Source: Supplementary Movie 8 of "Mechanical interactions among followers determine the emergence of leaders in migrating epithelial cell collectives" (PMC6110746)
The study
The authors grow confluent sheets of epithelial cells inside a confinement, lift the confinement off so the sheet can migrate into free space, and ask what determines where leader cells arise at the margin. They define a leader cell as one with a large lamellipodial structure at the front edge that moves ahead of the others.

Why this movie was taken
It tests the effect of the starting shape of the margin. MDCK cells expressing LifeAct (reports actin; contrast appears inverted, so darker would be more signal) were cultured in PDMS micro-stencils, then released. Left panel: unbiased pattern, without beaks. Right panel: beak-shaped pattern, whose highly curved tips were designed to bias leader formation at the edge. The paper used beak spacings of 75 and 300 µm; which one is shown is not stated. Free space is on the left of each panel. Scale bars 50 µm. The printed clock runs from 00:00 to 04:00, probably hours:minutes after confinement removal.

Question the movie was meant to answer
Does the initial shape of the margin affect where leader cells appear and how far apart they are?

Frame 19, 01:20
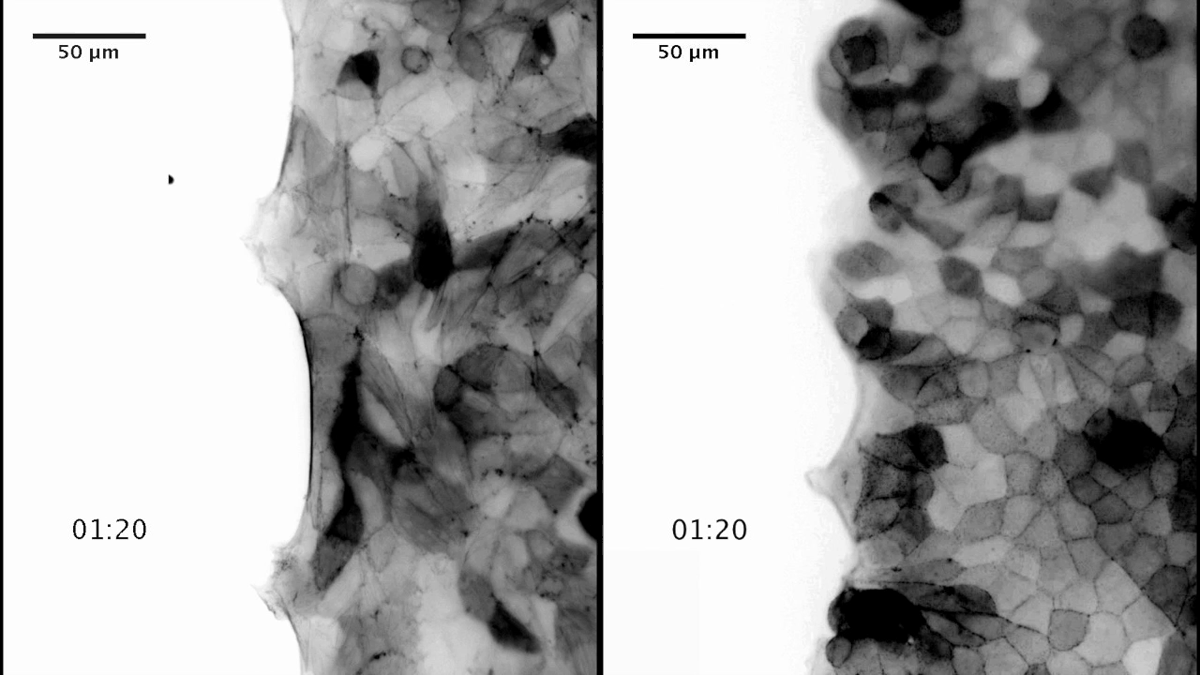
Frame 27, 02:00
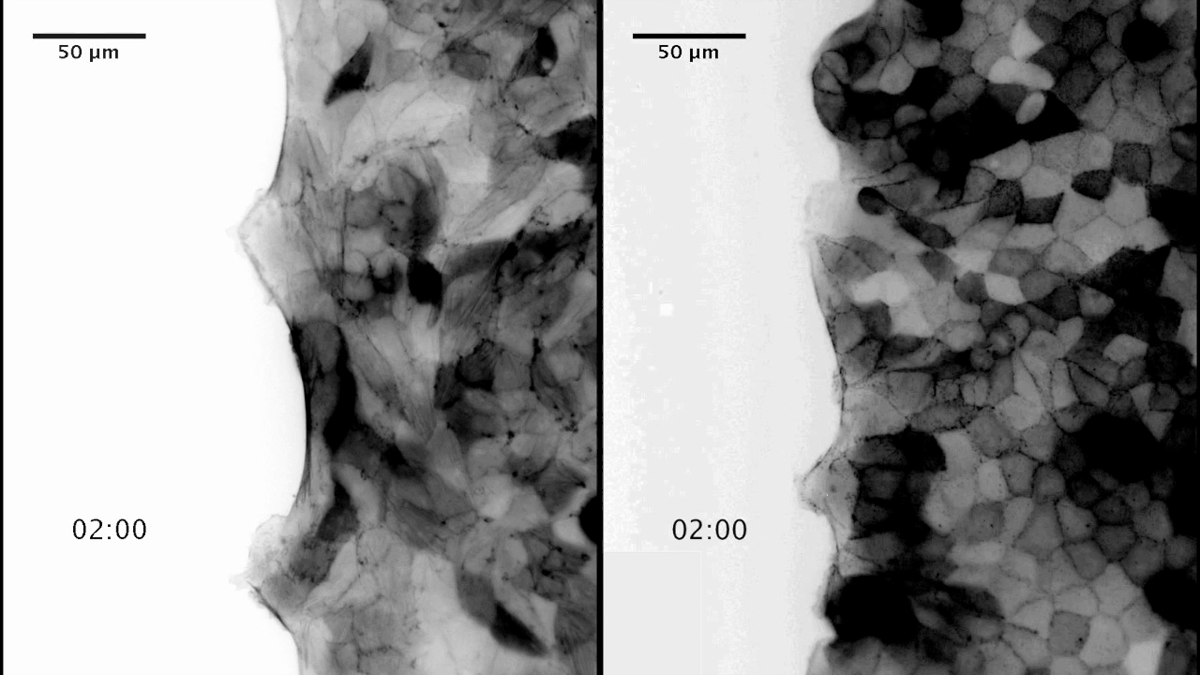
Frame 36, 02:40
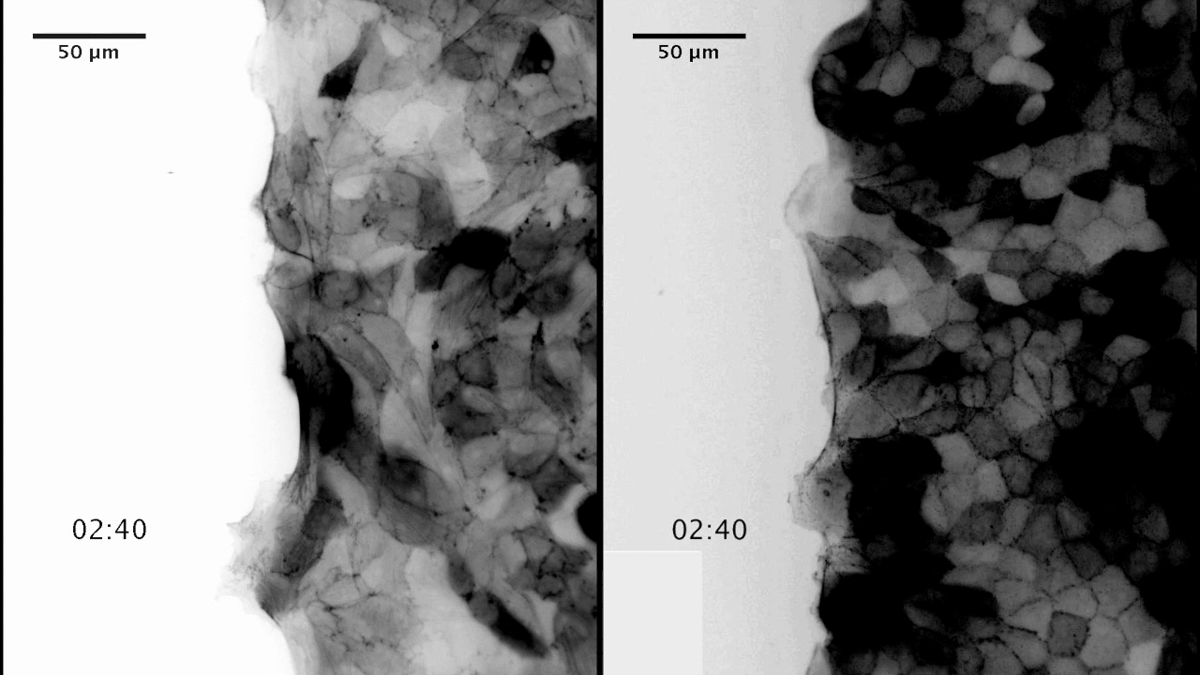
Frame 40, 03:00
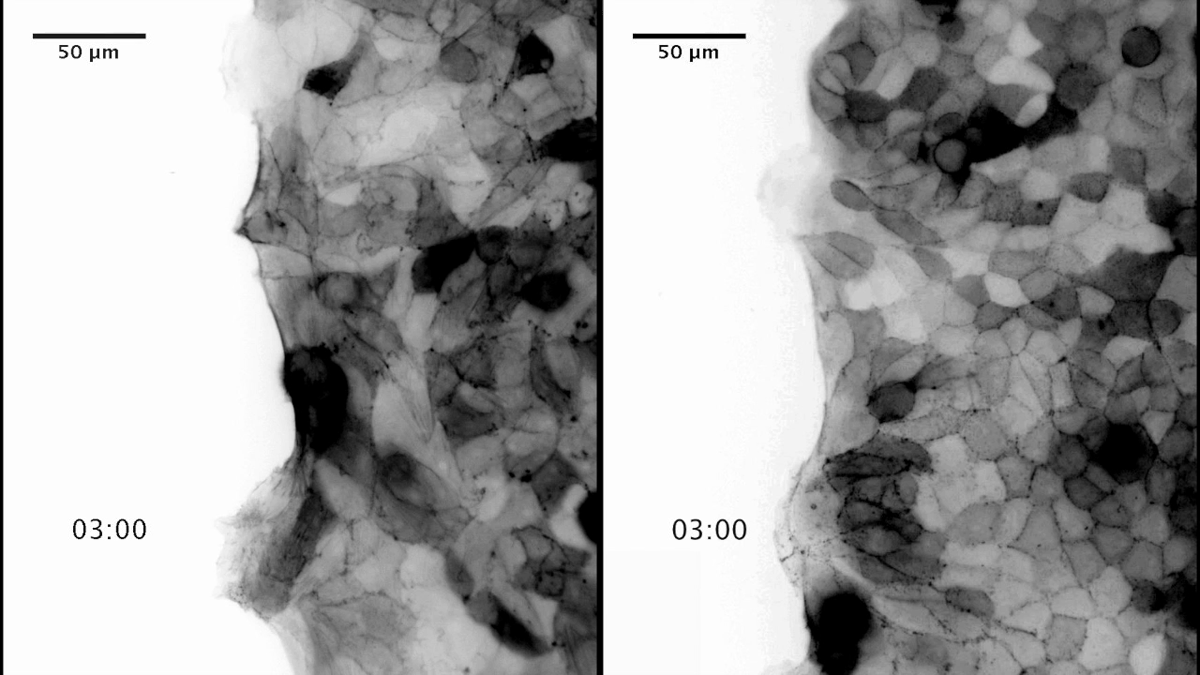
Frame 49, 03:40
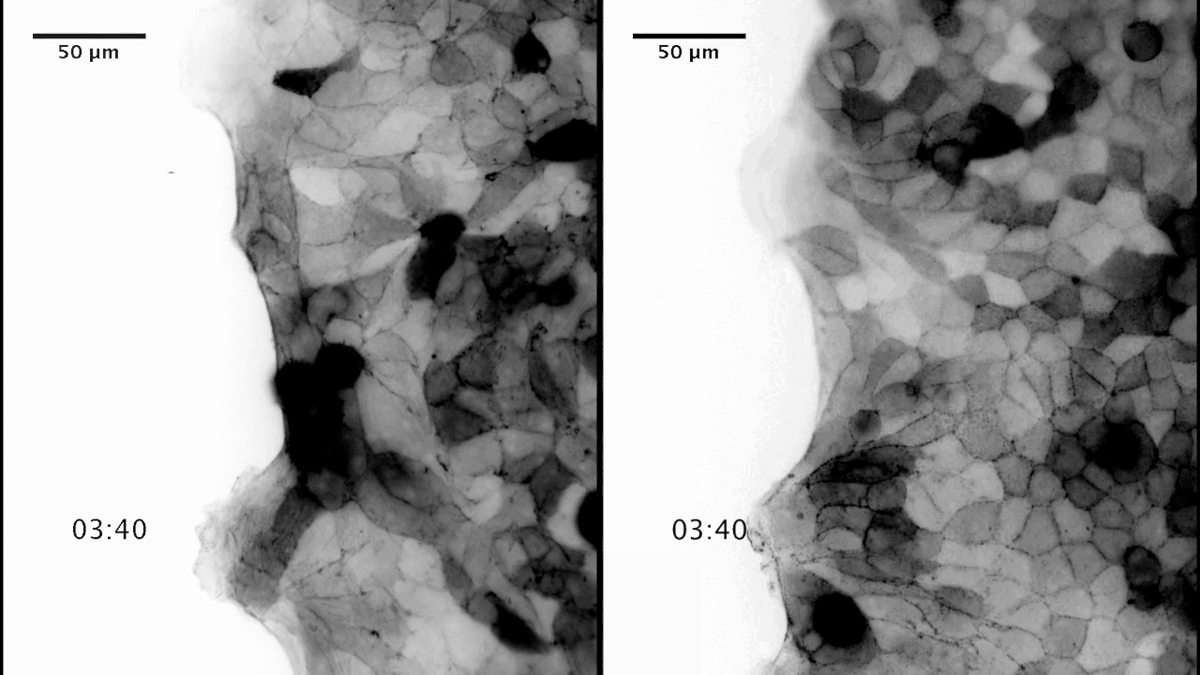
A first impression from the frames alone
A lasting leader grows out of an originally concave notch. Frames: a pale cell in the notch spreads a rounded fringe from about 01:00, draws level with the tips by 02:00 and becomes the foremost lobe by 03:00-04:00, while the top tip next to it hardly moves. Established: concave edges of MDCK sheets usually favour actin cables, so this is the opposite of the expected bias. Inference: something other than local margin curvature selected this cell, for example follower mechanics, cell thickness or local density.

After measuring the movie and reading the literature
One leader cell arises between designed tips
In a single cell sheet released with pointed beaks meant to make the tip cells lead, one of the two lasting leaders grew from the wall of a hollow and the other from a tip; the paper's own figure already marks the first with an arrow between two beaks.

When this sheet is released with a toothed margin, the cells at the teeth are expected to lead. In the one field shown, one of two lasting leaders starts in a hollow and the other at a tooth. What chose the first cell is untested: stress and thickness were not recorded here, and no second beaked movie exists among the paper's files opened.

What is seen: at 00:00 a pale cell lies on the wall of the first notch, between a dark apex cell and the dark cell of tip 2. Its free edge is concave, about -0.03 to -0.05 per um, against +0.10 at the neighbouring tips. The wall advances by 00:20-00:40; a fringe fills the notch at 01:00 and is by then convex. It is level with both tips at 02:00, ahead at 02:20, and about 17 um ahead at 03:00, when tip 1 has moved 12 um and tip 2 22 um. Drift is a few pixels, and altered contrast and focus do not create the lobe. Only 13 independent time points exist.

What goes against the reader's stronger reading: the second leader grew from tip 3, continuously from 00:20. Notch 2 became a smooth margin and notch 3 closed. In the paper's 300 um example the leaders end near the beaks. A concave stretch in Movie 11 kept its cable. So tips may keep an advantage, and a sample of two cannot tell.

The expectation itself is half right. Concave MDCK edges favour cables, but also advance faster than convex ones and carry lamellipodia on about a fifth of their length. Filling the notch is ordinary; becoming a leader beyond the tips is the less expected part. Tip cells rounded and piled up after confinement, a flat neighbour with free space, feedback once the edge turned convex, or pulling by followers could each suffice.

The source paper already makes the main point. Figure 2e shows this very field, with its upper leader arrow midway between two beaks; the text concludes that collective dynamics override the bias because spacing is unchanged, and the authors tell a reviewer that leaders at curved regions are not always maintained. Not printed is a score of where leaders begin. The movie adds a caution: final arrows do not give origins, since the lower arrow also falls between beaks although its cell came from a tip. The T120 image also resembles the movie near 04:00, so one time label looks wrong.

The finding is real, consistent with the paper, and of low novelty. Scoring tip, wall and notch origins in many margins would settle whether tips retain an advantage.

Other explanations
(1) Poor tip cells (0.25): at release much of the margin, tips 1 and 4 included, is dark, rounded and piled up, and tip 1 stays a smooth out-of-focus dome, while the pale cell looks flat. Against: tip 3 was also dark at release yet its front cell led. Thickness is inferred; LifeAct brightness also varies with expression.
(2) Ordinary filling of a concave edge followed by convex feedback (0.2): concave MDCK edges advance faster than convex ones and still carry lamellipodia on 21.9 +/- 5% of their length. It explains drawing level, not overshooting by itself.
(3) The cell came from tip 2 (0.05): the dark tip-2 cell stays below it in all successive images, but 20 min steps and overlapping cells leave some doubt.
(4) A cell division at the notch apex (rounded at 00:40, paired at 01:00) loosened the edge: timing only, and the wall already moved at 00:20. Not weighed separately.
(5) Display or focus artefact: rejected.

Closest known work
PMC6110746 (opened; source) is nearest: same field, same conclusion at the level of spacing; it does not score where each leader starts. PMC4510701 (passages opened; 2015): concave edges of MDCK gaps favour actomyosin cables but advance faster than convex ones, with fewer, not absent, lamellipodia (21.9% against 39.2% occupancy); does not follow lasting leaders in the passages read. PMC12527913 (passages opened; 2025): lamellipodia more frequent at convex than concave MDCK edges; no notch-born leader in the passages read. PMC4831833 (abstract opening only): edge speed depends on initial confining geometry. Left as new: only a tracked description of one notch-wall origin.

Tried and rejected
A fixed-threshold margin contour was biased outward by haze and by display changes at 02:00-02:40; a relative-gradient contour with overlays replaced it, and its tip-3 values, spoiled by the printed clock, were discarded. The first tracking run returned nothing. My first draft said both other notches became smooth margin; enlarging the lower field showed this only for notch 2, and notch 3 closed. Literature searches for notch-born leaders, curvature feedback and division-triggered leaders gave no direct match.

